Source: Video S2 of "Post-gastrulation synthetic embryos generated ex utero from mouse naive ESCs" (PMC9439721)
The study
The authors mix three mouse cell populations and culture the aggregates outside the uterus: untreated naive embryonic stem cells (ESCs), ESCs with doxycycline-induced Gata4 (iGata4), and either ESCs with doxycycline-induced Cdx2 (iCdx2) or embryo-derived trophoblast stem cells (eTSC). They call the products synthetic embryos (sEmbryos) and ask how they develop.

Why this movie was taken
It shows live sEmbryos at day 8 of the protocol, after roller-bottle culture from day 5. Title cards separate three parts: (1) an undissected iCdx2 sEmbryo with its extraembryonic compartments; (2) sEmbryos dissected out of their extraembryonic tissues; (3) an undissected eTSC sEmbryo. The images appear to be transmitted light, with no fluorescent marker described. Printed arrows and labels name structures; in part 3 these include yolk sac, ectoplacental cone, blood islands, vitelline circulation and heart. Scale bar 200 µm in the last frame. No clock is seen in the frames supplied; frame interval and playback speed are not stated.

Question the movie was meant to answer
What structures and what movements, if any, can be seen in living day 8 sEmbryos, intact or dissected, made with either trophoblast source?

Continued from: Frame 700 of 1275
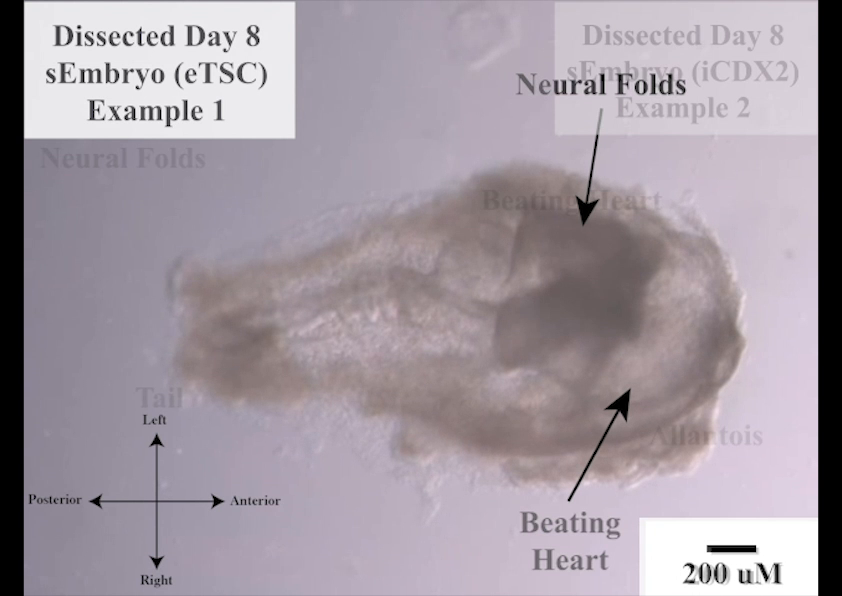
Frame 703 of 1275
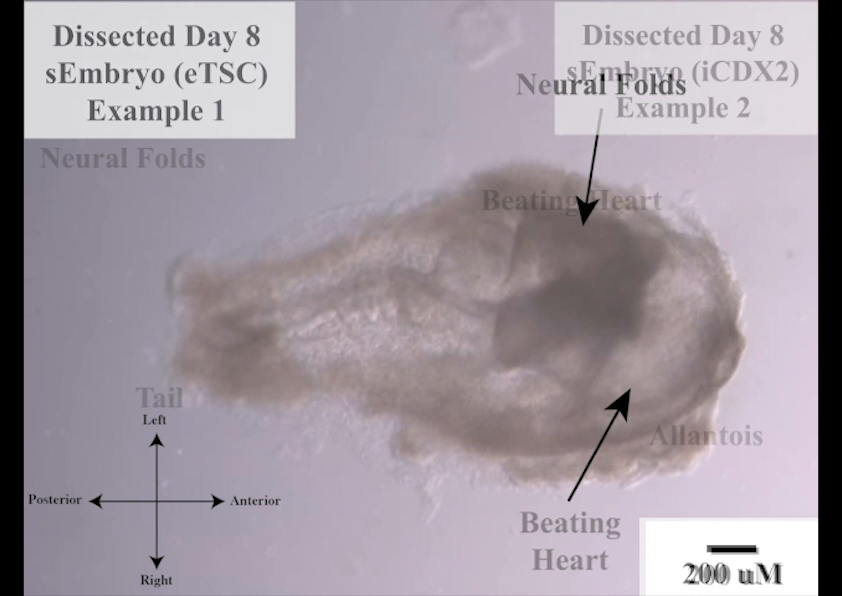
The eTSC sEmbryo does not visibly move over these three frames: the neural folds, pale heart region, trunk and posterior end all keep their positions and outlines. The recording has reached the same late-relaxation moment it showed in its first pass, so the stillness fits the gap between beats and does not count against a working heart. The cross-fade now lowers tissue contrast.

The labels for the iCdx2 sEmbryo strengthen, but its tissue still cannot be made out. Its allantois will be worth checking. In natural mouse embryos, BMP4 from the trophoblast-derived extraembryonic ectoderm is needed for the posterior epiblast to form this mesoderm. A well-formed allantois would therefore suggest that the iCdx2 cells had supplied a similar cue, although anatomy alone could not show which signal acted or where it came from.

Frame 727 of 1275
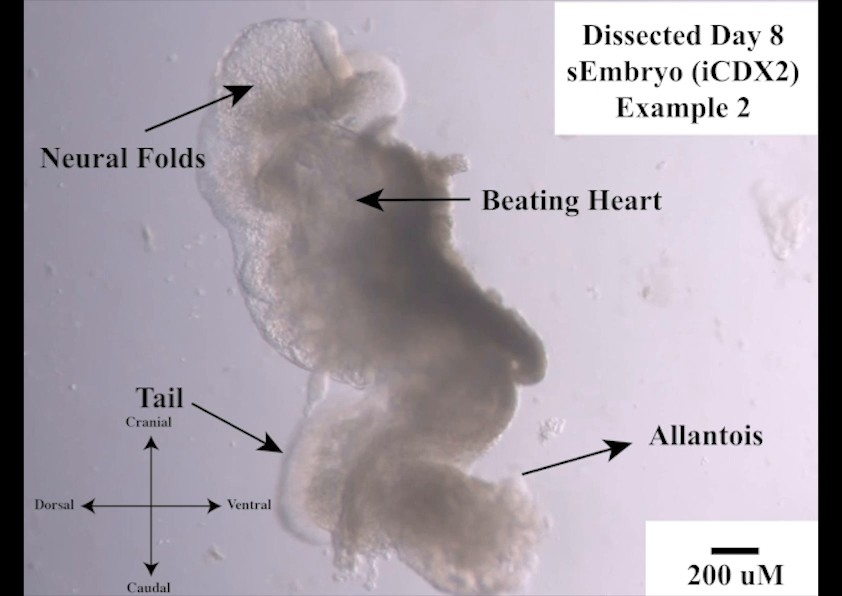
The iCdx2 sEmbryo shows the same basic body plan as the eTSC one, now seen from the side: neural folds at the cranial end, the labelled heart just caudal and ventral to them, then a trunk, tail and allantois. In natural embryos, head folding carries the cardiac mesoderm into this position beneath the foregut. The broad, translucent head folds probably reflect thin tissue seen face-on, whereas the dense ventral trunk may be overlapping gut and cut yolk-sac edge.

The allantois is labelled at a bulky, frayed lobe beside the tail, as expected for posterior mesoderm, perhaps torn from the chorion at dissection. That fits iCdx2 cells supplying adequate posterior signals, without showing which. The dorsal notch before the tail may be pre-turning curvature or a bend from handling, and the scalloped dorsal edge is not clear enough to count somites.

The trunk shifts by several micrometres as the image reaches full brightness, but most of this interval is a fade, so no heartbeat can be judged in it.

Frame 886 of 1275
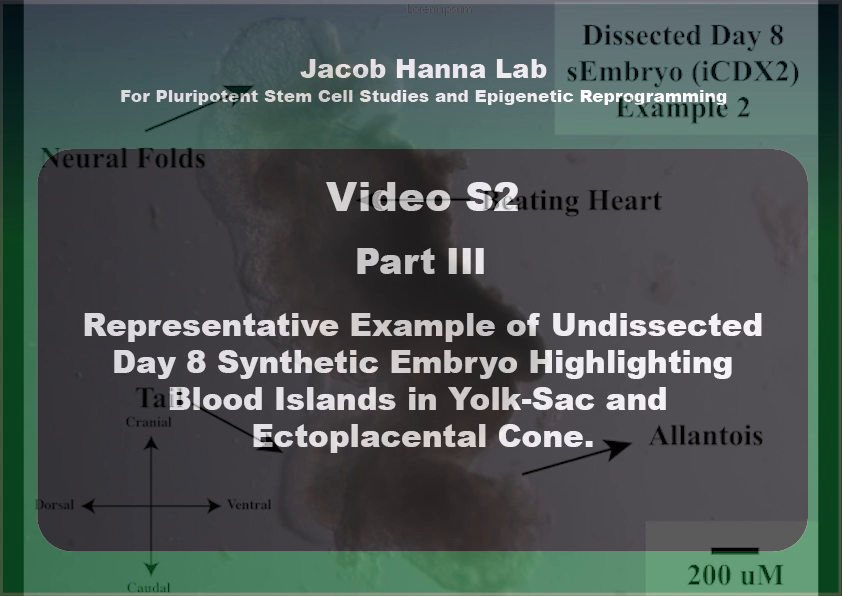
The dissected iCdx2 sEmbryo moves, and its heart is the likely driver. Small tissue at the tip of the heart label brightens and recovers three times, about 38 movie frames apart, even after the body's own movement is discounted, while neighbouring tissue changes far less. The trunk's dorsal edge also rocks back and forth by up to about 10 µm, roughly every 12–18 frames, while nearby particles in the medium drift without that rhythm. The local events fit cardiomyocytes contracting; the faster rocking may include recoil, but it does not keep one-to-one time with them and currents in the dish could add to it. The neural folds, tail and frayed allantois keep their form.

The part III card now covers it and announces an undissected sEmbryo, highlighting yolk-sac blood islands and the ectoplacental cone. In natural mouse embryos, blood islands form from Flk1-expressing mesoderm that leaves the posterior primitive streak, helped by endodermal signals such as Indian hedgehog and VEGF. Clear blood islands would therefore suggest that ESC-derived mesoderm and iGata4-derived endoderm had cooperated, whereas movement of blood cells would additionally require connected vessels and a pumping heart.

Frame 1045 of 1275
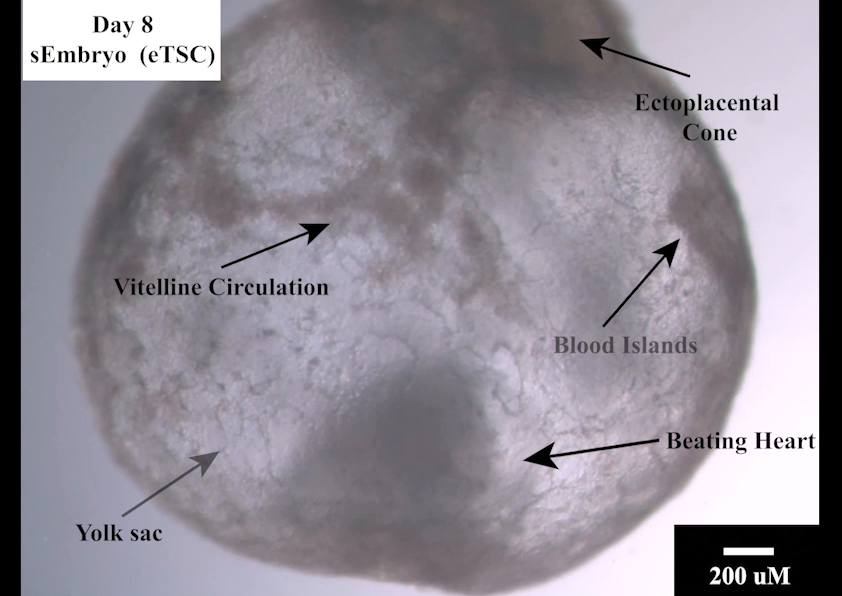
The eTSC sEmbryo has built a yolk sac, about 2.7 mm across, in which blood-forming tissue appears to be joining into a network. Dark patches lie at its margin, where the blood islands are labelled, and others merge into an irregular branching band at the vitelline label. Primitive red cells gathering haemoglobin would probably absorb light this way, though overlapping or folded wall could add to it. The patches lie mostly in the half nearer the ectoplacental cone, resembling the belt of blood islands in natural yolk sacs. This fits ESC-derived mesoderm and iGata4-derived endoderm having cooperated. Fine lines in the wall may be a capillary plexus or small folds.

The dense mass opposite the cone is probably the embryo, with the labelled heart at its paler edge. The overall layout matches the intact iCdx2 sEmbryo, so either trophoblast source can support it. Once the card clears, tissue at that paler edge already moves: one part darkens as a neighbouring part brightens, twice, about 20 movie frames apart, which fits a heart contracting and relaxing inside the sac. Blood-cell movement is not resolved, so connected-looking bands do not yet demonstrate circulation.

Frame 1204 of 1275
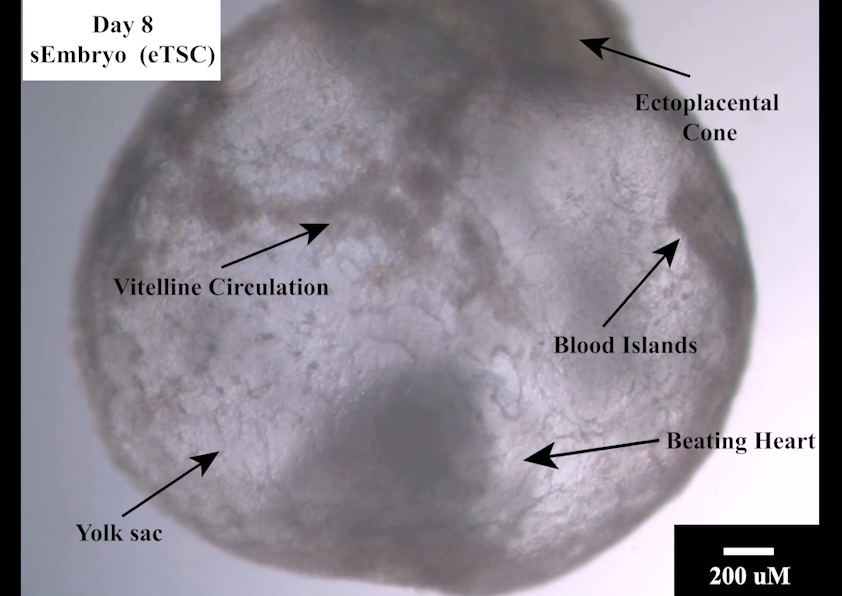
The heart of the eTSC sEmbryo beats regularly inside the intact yolk sac. At the labelled heart, on the pale edge of the embryo mass, one part darkens while a part a few hundred micrometres away brightens, then both recover, about eight times at a steady spacing near 20 movie frames. Neighbouring yolk-sac wall, the cone and the centre of the embryo mass show nothing comparable, so this is contraction of a small region rather than drift or flicker. The opposite changes at two sites suggest the heart swings or shifts its volume with each beat, although chambers cannot be made out.

The blood-forming tissue keeps its form: the labelled blood island and the branching band persist as features of the wall, while embryo and wall slip together some 10–15 µm away from the cone, probably by passive settling. The band shows no extra movement that would mark blood cells passing through it. In natural mouse embryos, primitive erythroblasts begin to enter the embryo proper with the onset of cardiac contractions (PMC5220011), though many stay in the plexus at first. A working heart can therefore coexist with static-looking patches, and plasma or a few cells would escape notice at this magnification.

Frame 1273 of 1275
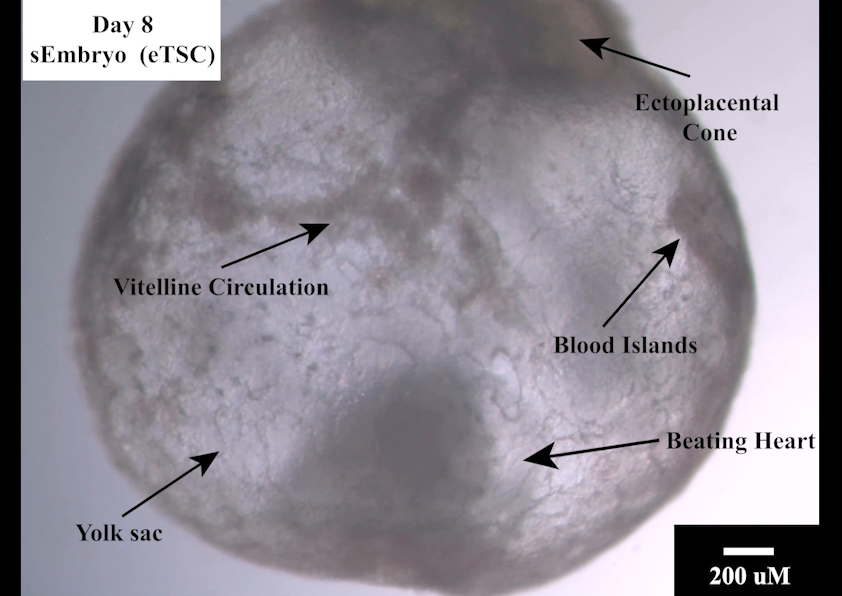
The heart of the eTSC sEmbryo is still beating as the movie ends, with about four more cycles at the same spacing near 20 movie frames. Such steady timing in one small place argues for a coordinated cardiac rhythm rather than scattered twitches. The yolk sac stays distended and the blood islands and branching vitelline band keep their form, with only a few micrometres of further settling. No blood cells can be followed along a vessel.

Taken together, sEmbryos made with either trophoblast source show the labelled conceptus-like anatomy: neural folds, a heart region, a yolk sac and an ectoplacental cone. This suggests that the three starting populations exchanged enough signals to pattern one another, although unlabelled tissue cannot reveal which cells built what. Function is supported for the heart: local, repeated movement appears at the labelled heart in intact and dissected specimens from both sources, most clearly in the two eTSC ones and most faintly in the iCdx2 ones. Blood flow still rests on the authors' labels. A known frame rate would turn these rhythms into heart rates, and higher magnification could test whether blood moves with them.

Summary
Three cell populations have organised into conceptus-like structures in which ESCs supply the embryo and extraembryonic mesoderm, iGata4 cells probably the yolk-sac endoderm, and iCdx2 cells or eTSCs the ectoplacental cone. In natural embryos, signals among these lineages pattern the body, and the heart then drives blood through the yolk sac.

The intact iCdx2 sEmbryo (frames 103–250) keeps a distended yolk sac with cone and neural folds, and a small region at its labelled heart contracts three times, about 57 frames apart. The dissected eTSC sEmbryo (376–703) shows a head-to-tail axis with open neural folds, and the tissue around its labelled heart moves about every 20 frames. The dissected iCdx2 sEmbryo (727–886) has folds, trunk, tail and allantois; tissue at its heart label changes about every 38 frames and its body rocks. The intact eTSC sEmbryo (1045–1273) carries dark, branching blood-forming tissue and has the clearest heartbeat, about every 20 frames.

The abrupt shift at 541 is not a movement of the embryo: the clip from 376 starts again there, so the second pass adds no new beats. No growth or remodelling was seen.

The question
The movie answers most of the question. Structure is reasonably clear: intact sEmbryos from both trophoblast sources show a yolk sac, ectoplacental cone and embryo mass (frames 247 and 1273), and dissected ones show neural folds and an extended body axis (535 and 730). Blood islands are most convincing in the eTSC sEmbryo. Names for hazy regions, especially allantois, depend partly on the authors' labels.

Heart movement is supported in all four specimens, because it is local to the labelled heart, repeats and reverses. Confidence is high in the intact eTSC sEmbryo, good in the dissected eTSC one, and moderate in the two iCdx2 ones, where only three events are seen in each. Blood flow is not shown: no blood cells can be followed and the vitelline band moves no more than plain wall. At this magnification that is not evidence against flow.

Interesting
First, heart movements come farther apart in both iCdx2 clips (about 57 and 38 frames) than in both eTSC clips (about 20). If all clips played at 30 frames per second in real time, which is not known, these would be roughly 30, 45 and 90 per minute. In natural embryos the first contractions run near 30 per minute and reach about 60 within hours (PMC5059139), so iCdx2 hearts might be younger. Temperature, playback speed and single specimens could explain it equally well, so confidence is low. Timed recordings at 37 °C with somite counts would test it.

Second, the intact eTSC yolk sac is wider (about 2.7 mm against 1.9 mm) and has more conspicuous dark patches, mostly toward the ectoplacental cone, as in natural yolk sacs. Trophoblast source might affect sac expansion or blood formation, but this is one specimen each. Measuring many sacs, counting embryonic-globin-positive cells, and staining Runx1 and Flk1 would test it.

Third, clear, rounded vesicles protrude beside the cone in the iCdx2 sEmbryo (frame 247). They may be fluid-filled outgrowths of endoderm or trophoblast, or blebs from stressed tissue. Their presence is clear but their identity is a guess. Lineage-labelled starting cells, Gata4 and Tfap2c staining, and a cell-death marker would distinguish these.

